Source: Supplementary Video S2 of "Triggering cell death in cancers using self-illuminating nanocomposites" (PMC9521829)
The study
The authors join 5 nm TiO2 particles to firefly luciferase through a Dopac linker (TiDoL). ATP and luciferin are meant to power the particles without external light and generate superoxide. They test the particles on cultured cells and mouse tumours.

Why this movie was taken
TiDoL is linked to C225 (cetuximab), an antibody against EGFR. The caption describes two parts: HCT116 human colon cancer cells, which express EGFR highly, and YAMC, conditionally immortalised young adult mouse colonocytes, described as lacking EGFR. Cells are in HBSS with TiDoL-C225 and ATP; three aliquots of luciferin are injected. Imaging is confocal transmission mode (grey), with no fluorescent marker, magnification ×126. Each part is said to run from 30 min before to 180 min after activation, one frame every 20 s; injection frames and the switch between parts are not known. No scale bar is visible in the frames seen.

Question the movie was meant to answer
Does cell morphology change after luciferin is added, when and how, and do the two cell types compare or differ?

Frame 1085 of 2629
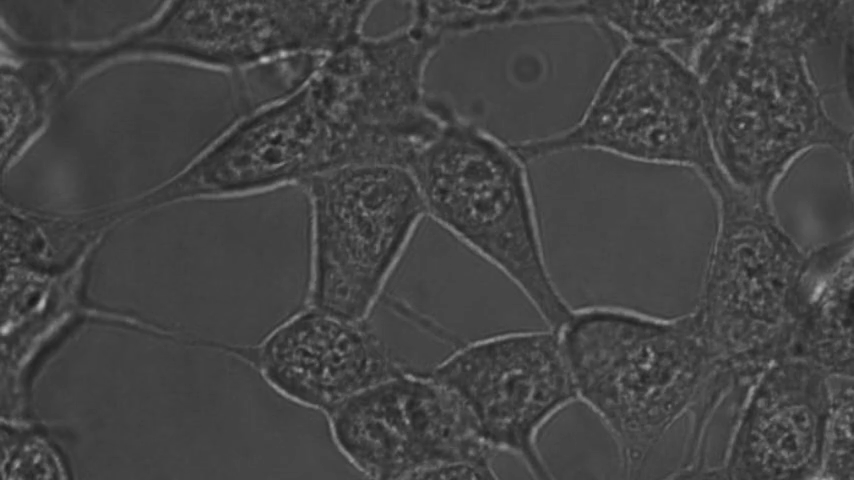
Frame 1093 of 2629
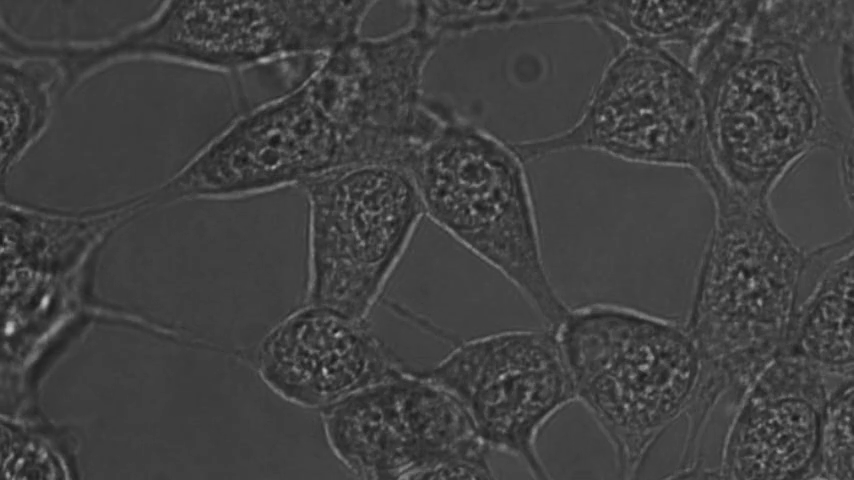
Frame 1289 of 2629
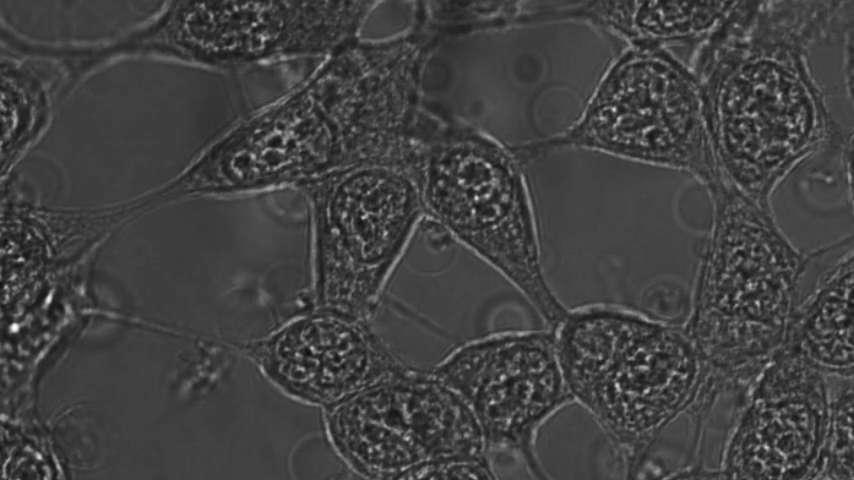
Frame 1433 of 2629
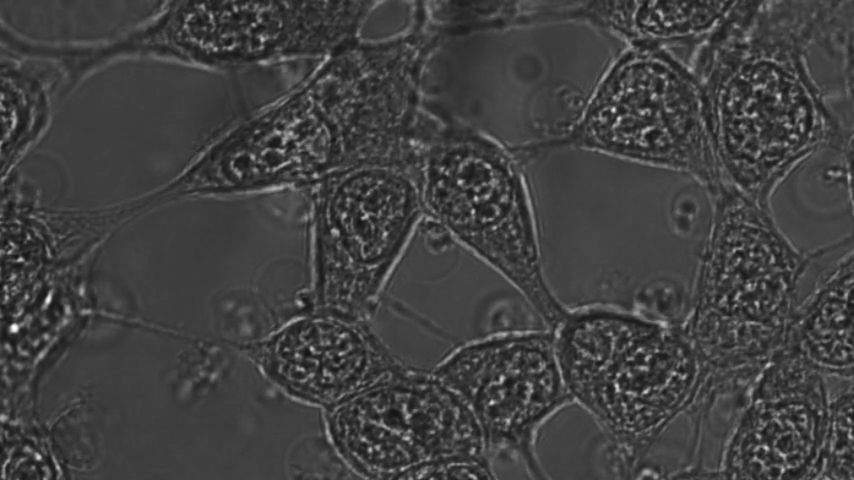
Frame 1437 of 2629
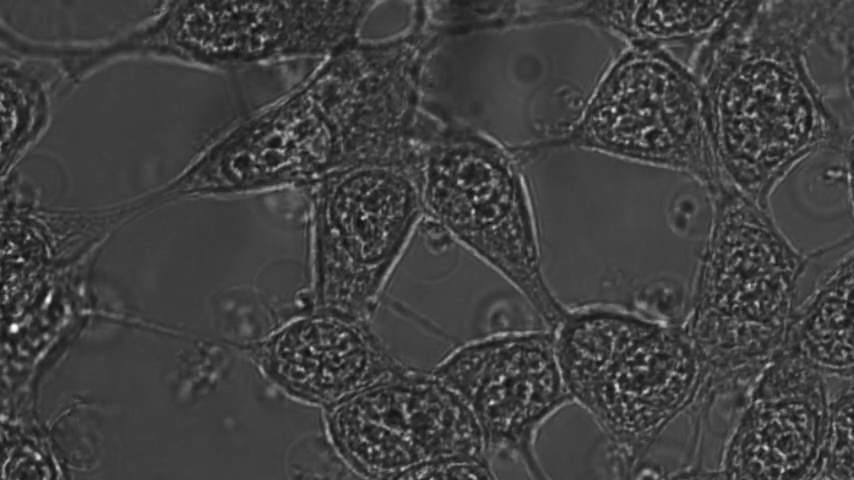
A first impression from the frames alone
Large, optically near-empty spheres inflate from motionless cells, stop growing and never retract. Seen: thin circular outlines appear at cell borders from about 1125. The one beside the upper right cell appears between 1125 and 1169. Each grows, levels off and keeps its outline, while parent borders and thin strands stay almost fixed. The interior looks nearly the same as the surrounding saline. Established: motility blebs usually carry cytosol and are retracted by a rebuilt actomyosin cortex; thiol-blocking chemicals make other cells shed large plasma membrane vesicles. Inference: the weak contrast suggests dilute contents, so water entry or a leaky membrane may inflate them rather than cytosol pushed out by contraction. That would be a vesiculation-like, oxidant-compatible state, different from apoptotic blebbing. The membrane area needed with no visible cell shrinkage is unexplained. Fluid addition or luciferin alone is not excluded.

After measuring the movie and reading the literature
Dying cancer cells inflate clear, lasting membrane blisters
Minutes after luciferin is added, particle-coated colon cancer cells that barely move inflate clear round blisters; in one field 8 of 10 measured never drew back and later held granules, 2 drew back slightly, and the source paper already shows these blisters as apoptotic bodies.

The tests that would settle the mechanism are missing: no dye entry, actin marker, density measure, scavenger or luciferin-only time-lapse accompanies this movie. What follows about cause is inference.

After luciferin, HCT116 cells carrying TiDoL-C225 push clear spheres from their free borders. At the three places the first reader named, the border is bare, then a ring forms on it and enlarges. The wide-field segment shows none on the free borders before luciferin and many soon after.

I widened the sample to ten measurable spheres in this one field. In eight the outer edge never visibly falls; in the two smallest it recedes about 4 px after frame 1200; none collapses. So 'never retract' is mostly but not wholly right. 'Stop growing' is wrong for the sphere under the V junction, which still enlarges at the end, while growth in the three tracked spheres slows from about 4-5 to 0.1-0.6 px per minute. 'Near-empty' is only a first stage: eight of ten later hold granules, the exceptions being the two that recede. Pale contrast cannot show dilute contents, since its sign reverses.

The cells hardly move, but they were equally still in the later pre-luciferin period, so stillness is not a response.

In Video 1, with particles lacking the antibody, four of four followed spheres show clear budding and then granules. In YAMC I saw none by eye, but a ring detector could not separate spheres from texture even in HCT116, so their absence is not established.

I favour, at about 60%, the familiar blebbing of dying cells whose cortex has failed: membrane lifts, fluid enters, granules follow. A review describes this for oxidative and energy-depletion death, and the paper's Fig 3B shows annexin-positive rings beside many propidium-positive cells, although not at the time of the movie. Against it, the text says membranes remain intact, and two spheres recede. Apoptotic bodies, the authors' reading, remain possible. Sealed thiol-type vesicles fit poorly with granule filling. Luciferin alone is made unlikely by end-point control wells known to me only from text.

The source paper already plots these spheres from 0 to 30 minutes, and antibody-free ones from 1 to 8 minutes, describing growth and content transfer and calling them pressurized apoptotic bodies. What remains is a growth curve, a retraction count and a caution about the word apoptosis. That is a modest addition, not a discovery.

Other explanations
1. Apoptotic blebbing or apoptotic bodies, the authors' reading: about 20%. For: annexin and chromatin change in text; slight recession of F and G. Against: onset within about a minute, no repeated extension and retraction in 8 of 10, no fragmentation of cells in view, PI-positive cells in Fig 3B.
2. Sealed dilute vesicles as with thiol blockers, the reader's lead: about 10%. For: large, round, pale at first. Against: 8 of 10 later hold granules; F and G, which stay clear, would fit, as would late movement of E from the border.
3. Fluid addition or luciferin alone: about 7%. No saline time-lapse exists in the files opened. Supplement lists end-point wells with ATP plus luciferin without particles and with luciferase alone (Table S2), and says that wells other than 5 and 6 had yellow medium from living cells (Fig S9); captions only, pictures not viewable.
4. Optical ring, debris or gas bubble: under 3%. Against: rings start on cell borders, enlarge in place, appear in two movies and then enclose granules. Drifting debris does cross the field and may add to granules over C.

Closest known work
PMC9521829 (opened; source) is nearest: same cells and same spheres over time. Left as new: a growth curve, the 8 of 10 versus 2 of 10 retraction count, and a different label.
PMC3513597 (opened, bleb passages): review; oxidative or ATP-depletion death needs cytoskeletal disruption, then pressure-driven oncotic blebbing. Nearest for mechanism; other cells and triggers.
PMC9655257 (opened, bleb passages): photodynamic time-lapse; blebbing at 10-15 min with PLP after contraction, swelling and rupture at high light. Differs in the contraction and the RhoA/ROCK account.
PMC8293990 (opened, passages): osmotic swelling and blebbing with PI entry in pyroptotic astrocytes; different trigger.
Abstracts only: PMC4480731 (nuclear gas bubbling death), PMC5680215 and PMC7177368 (giant plasma membrane vesicles from induced blebs).

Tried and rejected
Ring detector for the YAMC negative: failed its positive control. At the stricter setting it gave 14-16 hits before spheres, 19-23 with spheres, and 22-37 in YAMC, mostly texture, so it is not used and the YAMC absence rests on eye alone. Free circle fit and unconstrained tracker jumped to granules; the outer-ring tracker is used and agrees with the raw kymographs. Interior contrast as dilution: sign reverses. C2 kymograph ray missed its edge. In Video 1 two of six chosen places held no sphere. Artefacts considered: drift, zoom replay of the same recording, brightness dip at 611. First script failed on an argument; search for bubbling death gave mainly bubble physics; supplement pictures would not open.

